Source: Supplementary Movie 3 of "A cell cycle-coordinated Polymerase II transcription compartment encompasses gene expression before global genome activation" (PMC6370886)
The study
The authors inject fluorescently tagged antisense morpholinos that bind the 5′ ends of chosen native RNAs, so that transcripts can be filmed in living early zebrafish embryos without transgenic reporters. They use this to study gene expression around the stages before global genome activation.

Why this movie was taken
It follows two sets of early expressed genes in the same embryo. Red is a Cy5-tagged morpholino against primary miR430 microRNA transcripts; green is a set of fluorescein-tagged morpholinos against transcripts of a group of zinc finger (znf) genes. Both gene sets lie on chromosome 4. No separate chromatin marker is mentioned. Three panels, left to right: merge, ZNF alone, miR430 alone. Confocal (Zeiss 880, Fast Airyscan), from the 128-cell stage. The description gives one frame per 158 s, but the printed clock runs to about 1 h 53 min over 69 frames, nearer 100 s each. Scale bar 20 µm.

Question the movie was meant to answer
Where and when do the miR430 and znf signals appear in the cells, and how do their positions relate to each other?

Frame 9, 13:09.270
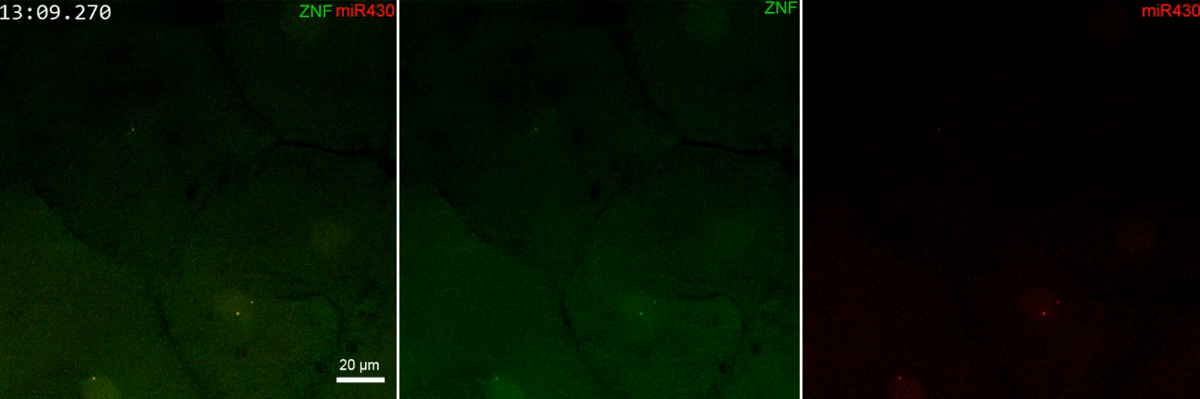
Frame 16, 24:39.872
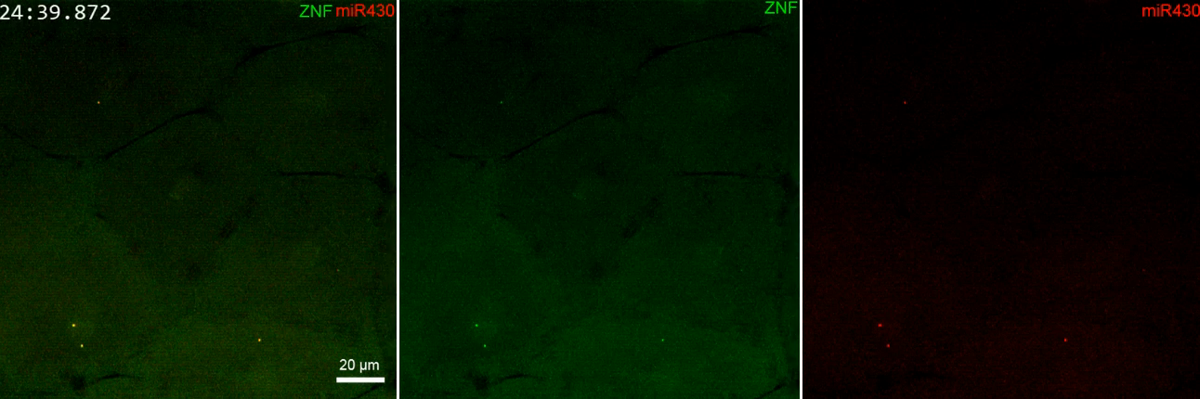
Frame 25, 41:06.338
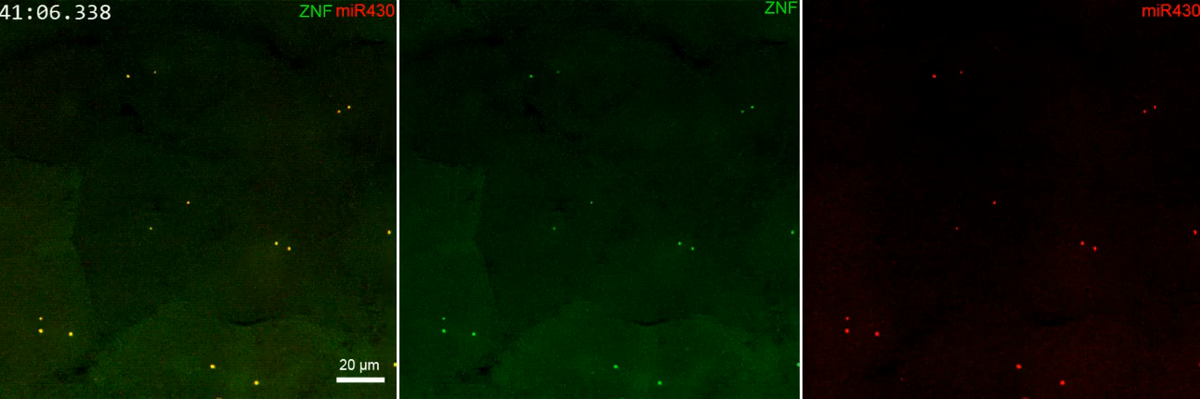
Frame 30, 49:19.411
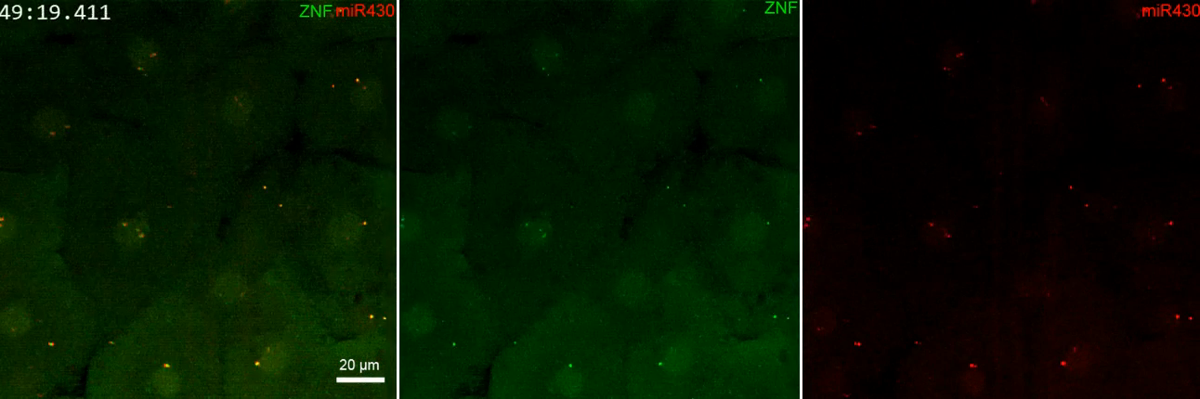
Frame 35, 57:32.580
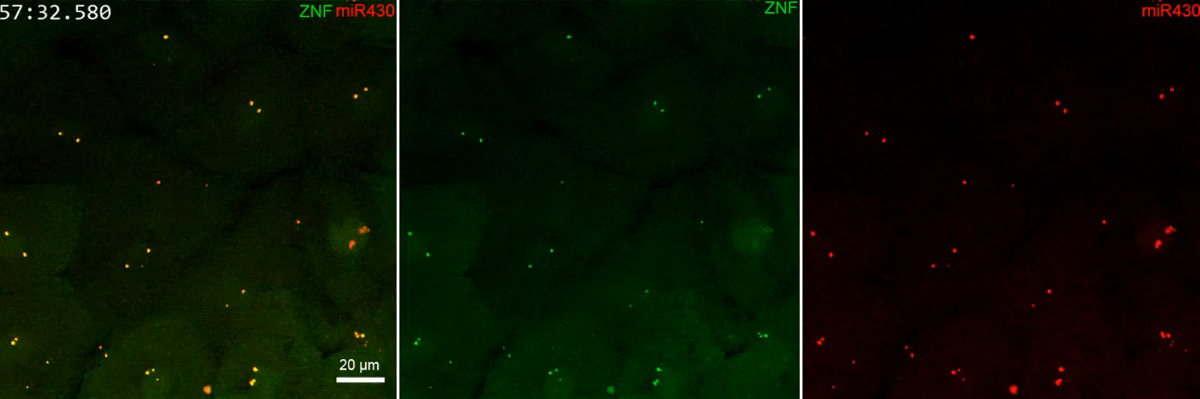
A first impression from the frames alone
The balance between ZNF and miR430 signal in foci shifts strongly between cycles. Frames show: until about frame 28 nearly every focus contains both probes at comparable brightness; from frame 30 new nuclear foci are mainly miR430, with ZNF late, weak or beside them. In frames 43-47 miR430 bodies become large while most nuclei have only small ZNF points. Because ZNF points are still detected late, complete loss of probe is unlikely. Inference: early foci may differ in composition (for example read-through or mixed clusters), the miR430 array may ramp up faster than the znf genes, or ZNF probe may be depleted, diluted over more nuclei or outcompeted. Expected co-activation on chromosome 4 does not by itself predict the changing ratio.

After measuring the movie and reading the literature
Zinc-finger share of early transcription spots falls
In one zebrafish embryo the zinc-finger to miR430 brightness ratio at shared transcription spots falls about four-fold over five waves of cell division, mainly as the miR430 label grows and the zinc-finger label gets dimmer; whether this is gene activity or partly fading of the green dye was not tested.

What is untested comes first: there is no dye swap, RNA FISH, raw data or bleaching control, and only one embryo carries both probes. The finding is about probe signal, not yet about RNA.

In early zebrafish embryos the first transcription is concentrated in a pair of nuclear bodies on chromosome 4. This movie labels miR430 transcripts with Cy5 and a group of zinc-finger transcripts with fluorescein. The first reader saw the balance move towards miR430, and it does. Per nucleus the ratio is about 0.55, 0.48, 0.26, 0.12 and 0.12 in five waves (4, 36, 63, 106 and 199 nucleus-frames; repeated views, and the first wave is thin). Foci matched for size and miR430 brightness show the same trend, so saturation and compression are not the cause. The change is graded, not a switch near frame 30, and is level from the fourth wave.

The miR430 signal per nucleus rises about five-fold and peak zinc-finger brightness falls about four-fold. Whether total zinc-finger signal falls depends on the measure. It looks level in nuclei with visible haze, but almost vanishes at foci without haze, and its field sum also falls. Most zinc-finger peaks still lie on miR430 peaks, 94% in the second wave and 63% in the last.

In four of five waves the ratio starts low and rises, so zinc-finger signal seems to lag. Bleaching would push the other way. But the ratio drops again late in two of those waves, and field sums show the lag less clearly, so this is a hint only.

The cause cannot be decided. Fluorescein-tagged miR430 brightens about three-fold and levels off in light-sheet Movie 1, but fades wave by wave in confocal Movie 6. The paper's own volumes show little miR430 growth from 128 to 512 cells. These count against a purely biological reading. Against pure fading, diffuse green is nearly constant through frame 50, when most of the shift occurs. A mixture is my best guess (about 55%). Probe depletion is unlikely at the injected dose.

The paper uses the movie for colocalisation, and its two-colour panel, Fig. 5f, shows the 256-cell stage only. Its CAGE data and a published time course (PMC5690287) show zinc-finger expression rising in bulk, which does not predict this ratio. I found no paper reporting it, within an open-access search that could not reach everything.

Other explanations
(a) RNA composition change alone, 20%. For: matched foci still shift; early-wave rise of the ratio opposes bleaching. Against: Movie 6 fading; late-wave falls in B and C; bulk CAGE shows znf rising from 64-cell to high stage (Supp. Fig. 4a), though bulk has no per-focus ratio. (b) Fluorescein fading or loss of usable probe alone, 20%. For: Movie 6; near-loss of ZNF at haze-free foci. Against: diffuse green nearly constant through f50. (c) Probe depletion or dilution, about 5%: embryo cleaves without growing (general knowledge), dose 2 nl of 7 uM per MO, roughly 8e9 molecules; free probe was not measured. (d) ZNF RNA or loci dispersing: possible contributor to (a) or the mixed view, untested; offset peaks 1% to 16% fit it. Nuclear haze is not evidence, as the mismatch probe also gives haze. (e) Cy5 bleed-through, <3%: would fix the ratio. (f) Saturation, compression, misregistration, <5%: matched foci, panels aligned; display gamma unknown. (g) Cross-hybridisation in early foci: not excluded here; mismatch probes lose foci in Fig. 5f.

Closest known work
Nearest: PMC6370886 (opened, the source), same movie and colocalisation; what is left is the graded ratio fall and the early-wave ZNF lag. PMC5690287 (opened): chr4 ZnF mRNAs rise greatly from the 1000-cell stage to dome in bulk; no foci or miR430 ratio. PMC6803375 (opened): miR430 morpholino foci with Pol II Ser2P and H3K27ac; no znf hits in passages returned. PMC11021188 (opened): two mir430 transcription bodies; no ZNF/miR430 ratio in passages returned. PMC11075544: abstract opening only. A later miR430 body paper recalled from memory was searched for and not found, so not checked.

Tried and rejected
Sharp switch near f30: rejected. Saturation and small-spot compression: rejected by matched foci. Bleed-through: rejected, ratio not constant. My own stronger claim that ZNF per nucleus is level and merely spread: withdrawn as a general claim, because haze-free foci and field sums fall and masks grow with red. First per-focus integrals may be haze-inflated; a check subtracts the mean of the same nucleus, but displaced-mask controls were not run. Movies 1 and 2 cannot test the ratio; Movie 1 integrals use only frames with many foci because timestamp and scale bar are counted as saturated objects; Movie 2 too blurred per focus.

